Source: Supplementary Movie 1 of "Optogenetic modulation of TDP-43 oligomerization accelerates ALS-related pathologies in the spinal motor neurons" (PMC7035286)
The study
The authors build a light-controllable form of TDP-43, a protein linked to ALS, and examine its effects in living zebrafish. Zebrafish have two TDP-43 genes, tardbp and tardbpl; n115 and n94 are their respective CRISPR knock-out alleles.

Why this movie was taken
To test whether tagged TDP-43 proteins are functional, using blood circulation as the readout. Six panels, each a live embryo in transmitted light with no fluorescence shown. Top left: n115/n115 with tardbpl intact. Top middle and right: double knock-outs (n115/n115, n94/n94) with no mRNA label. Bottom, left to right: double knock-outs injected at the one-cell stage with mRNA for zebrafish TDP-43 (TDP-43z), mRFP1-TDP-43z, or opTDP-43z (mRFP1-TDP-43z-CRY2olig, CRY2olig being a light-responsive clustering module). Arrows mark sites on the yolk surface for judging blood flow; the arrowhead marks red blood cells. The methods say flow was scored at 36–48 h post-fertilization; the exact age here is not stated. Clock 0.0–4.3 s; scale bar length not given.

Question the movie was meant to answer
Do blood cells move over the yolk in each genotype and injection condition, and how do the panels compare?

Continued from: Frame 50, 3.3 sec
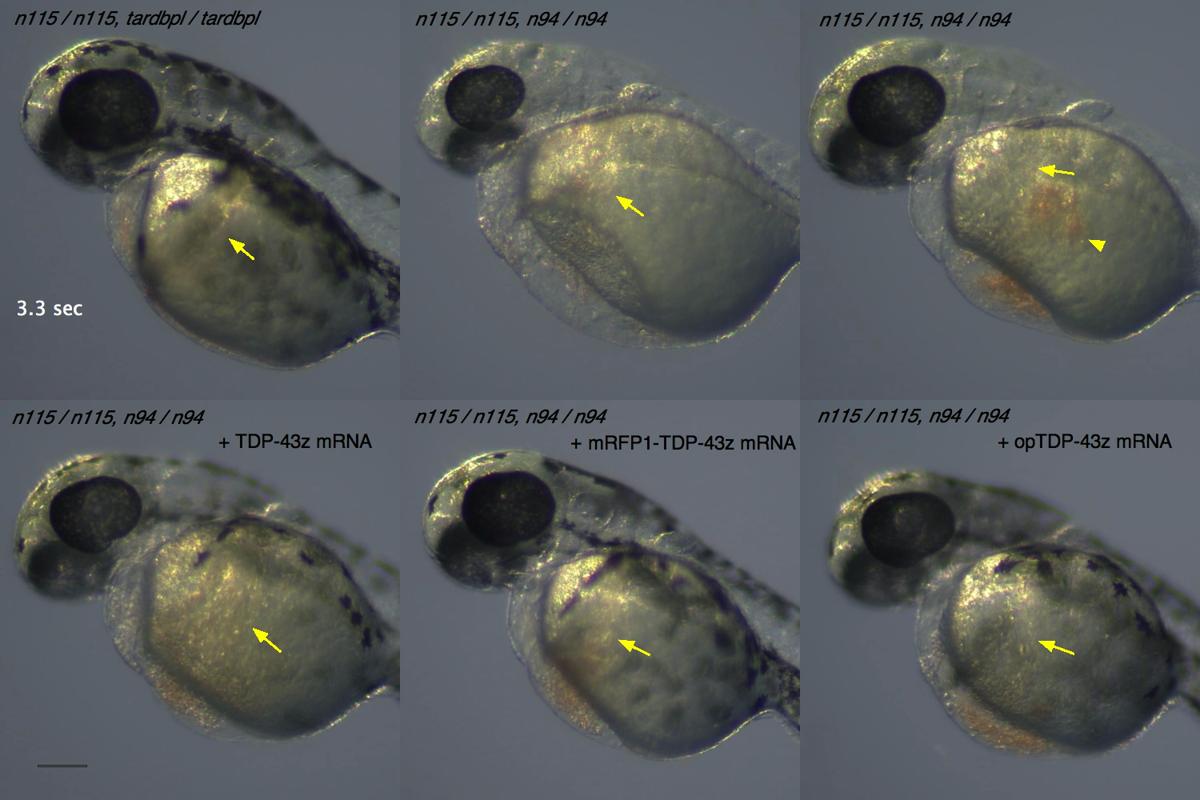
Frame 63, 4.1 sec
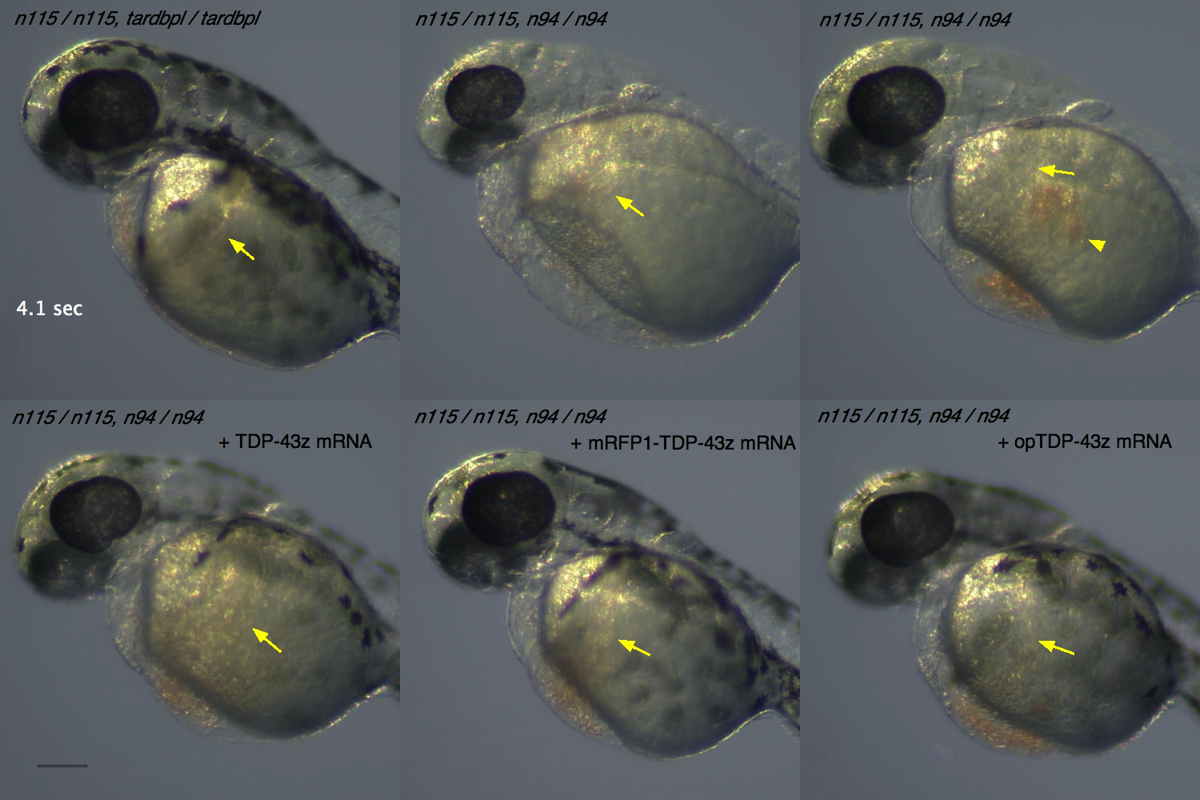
The circulating and stalled embryos stay sharply divided over this further 0.9 s, about two heartbeats. The three injected embryos keep sending blood ventrally over the yolk, and in the tardbpl-intact embryo cells still run along the ventral rim toward the heart. In the TDP-43z embryo the stream appears to quicken and slow with each beat, almost never reversing, as expected of pulsatile venous return.

In the uninjected double knock-out, the patches by the arrowhead have now stayed in place for 4.1 s. The larger pool below its heart keeps its place too, but the cells inside it are gradually rearranging, and a few bright ones now stand out at its upper edge. The beating heart thus stirs this blood without driving a visible stream onto the yolk. In the other uninjected knock-out, the faint blood tint ahead of its arrow does not travel either. Both animals therefore combine a beating heart with stagnant yolk blood, which points to an unconnected or blocked circuit, or to contractions too weak to move it.

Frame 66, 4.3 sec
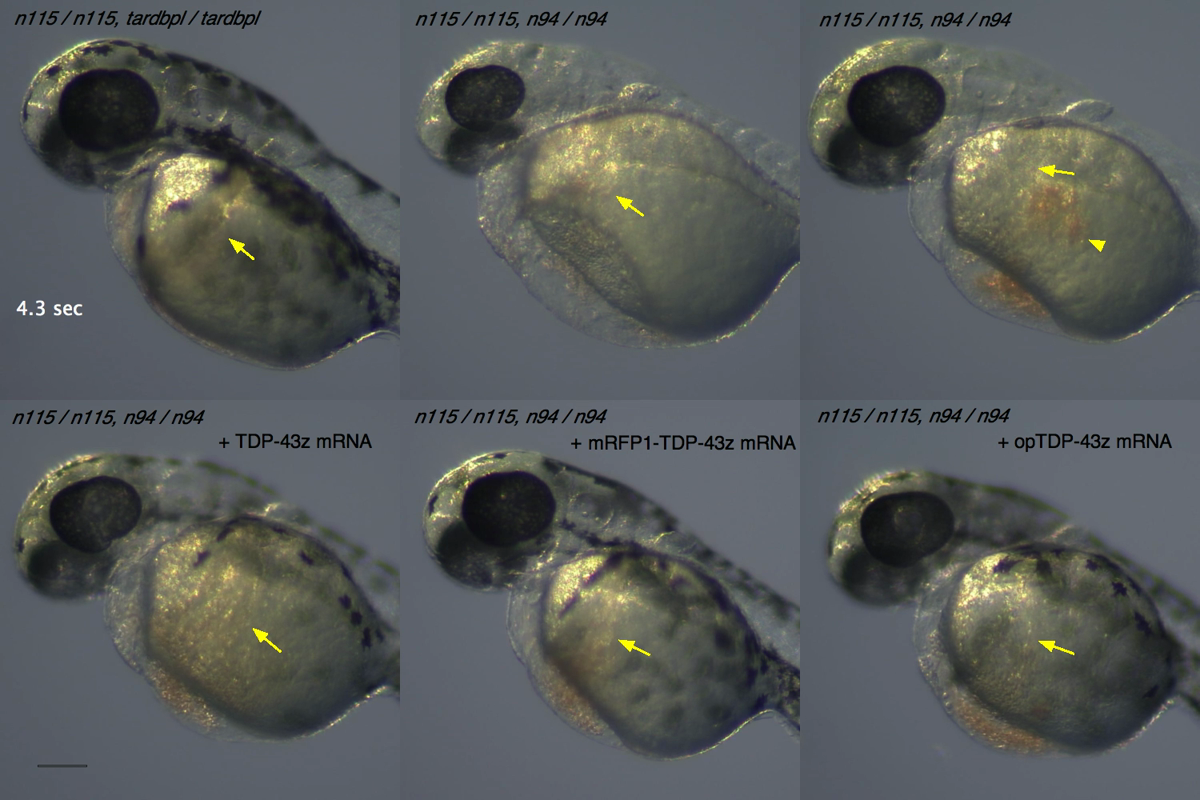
Blood over the yolk of the TDP-43z-injected double knock-out takes another pulse of venous return as the movie ends. The grain ahead of its arrow steps ventrally and slightly toward the head between 4.1 and 4.3 s and is partly drawn into short oblique streaks, while the neighbouring melanophores stay sharp. Red cells moving during one exposure would smear this way, though similar streaking has come and gone before. The stream is running toward the heart, as in a working common cardinal vein.

In the uninjected double knock-out, the haemoglobin-tinted patches by the arrowhead hold their place to the end, so 4.3 s, about twelve heartbeats, pass without visible through-flow. The other uninjected embryo's faint tint is also static through about seven slower beats. The movie therefore shows yolk blood stalled without either gene, despite beating hearts, and flowing in the embryos given TDP-43z, mRFP1-TDP-43z or opTDP-43z mRNA. Neither the mRFP1 tag nor the CRY2olig module prevents TDP-43z from restoring circulation in the embryos shown.

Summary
In these embryos, venous blood normally returns to the heart in a broad sheet over the yolk, so moving red cells report both pumping and an open vessel. In other work, tardbpl compensates for tardbp loss (PMC5417676), while losing both leaves vessels mis-patterned and unperfused and muscle degenerating (PMC10299809). Anatomy separated the embryos at 0.0 s: both uninjected double knock-outs had swollen pericardia and no obvious trunk or yolk melanophores, whereas the injected embryos looked healthier. All six hearts beat throughout, at about 2.5 to 2.8 beats per second, except one uninjected knock-out at about 1.7. From 0.0 to 4.3 s, about twelve beats, the patches at the arrowhead rocked with the heart but never travelled, and the faint tint in the other uninjected embryo stayed put. In all three injected embryos red cells streamed from dorsal to ventral over the yolk, past fixed melanophores, toward the heart. In the tardbpl-intact embryo blood at the arrow was renewed too fast to follow, and cells at the ventral rim ran toward the heart. The opTDP-43z embryo drifts slowly as a whole, but its blood moves relative to its own tissue.

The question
The movie answers it for these animals. Blood on the yolk is stalled in both uninjected double knock-outs (compare 0.0, 1.1, 3.3 and 4.3 s), although their hearts beat. It flows in the tardbpl-intact embryo and in the double knock-outs given TDP-43z, mRFP1-TDP-43z or opTDP-43z mRNA, in the direction of venous return. The tagged proteins, including the light-responsive one, are therefore functional by this readout. Flow at the opTDP-43z arrow is slower than with mRFP1-TDP-43z, but one embryo cannot show whether rescue is weaker. With one or two embryos per condition, the movie gives no rescue frequency.

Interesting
First, the uninjected double knock-outs pigment their eyes but lack obvious body melanophores, which injected embryos have. TDP-43 loss may impair neural-crest melanophores, or simply delay development; one knock-out also has a small eye and a slow heart, which suits delay. The pattern is clear, its cause uncertain. Stage-matched mitfa and dct in situs would separate these.

Second, red cells without either gene form stationary yolk patches. They may have leaked, or be trapped in a blind channel. I am confident of the stasis, not of the site. Double-transgenic kdrl:GFP; gata1:DsRed knock-outs, with dye angiography, would show whether endothelium encloses them.

Third, both knock-out hearts beat rhythmically while yolk blood stands still, and in the arrowhead embryo the pool below the heart is stirred but not pumped onward. Absence of a heartbeat is therefore ruled out as the cause. A blocked or unconnected circuit is likelier, given the vessel defects known from other work, but weak contractions remain possible. High-speed imaging of the heart, and heart-specific versus endothelial-specific TDP-43 rescue, would locate the failure.

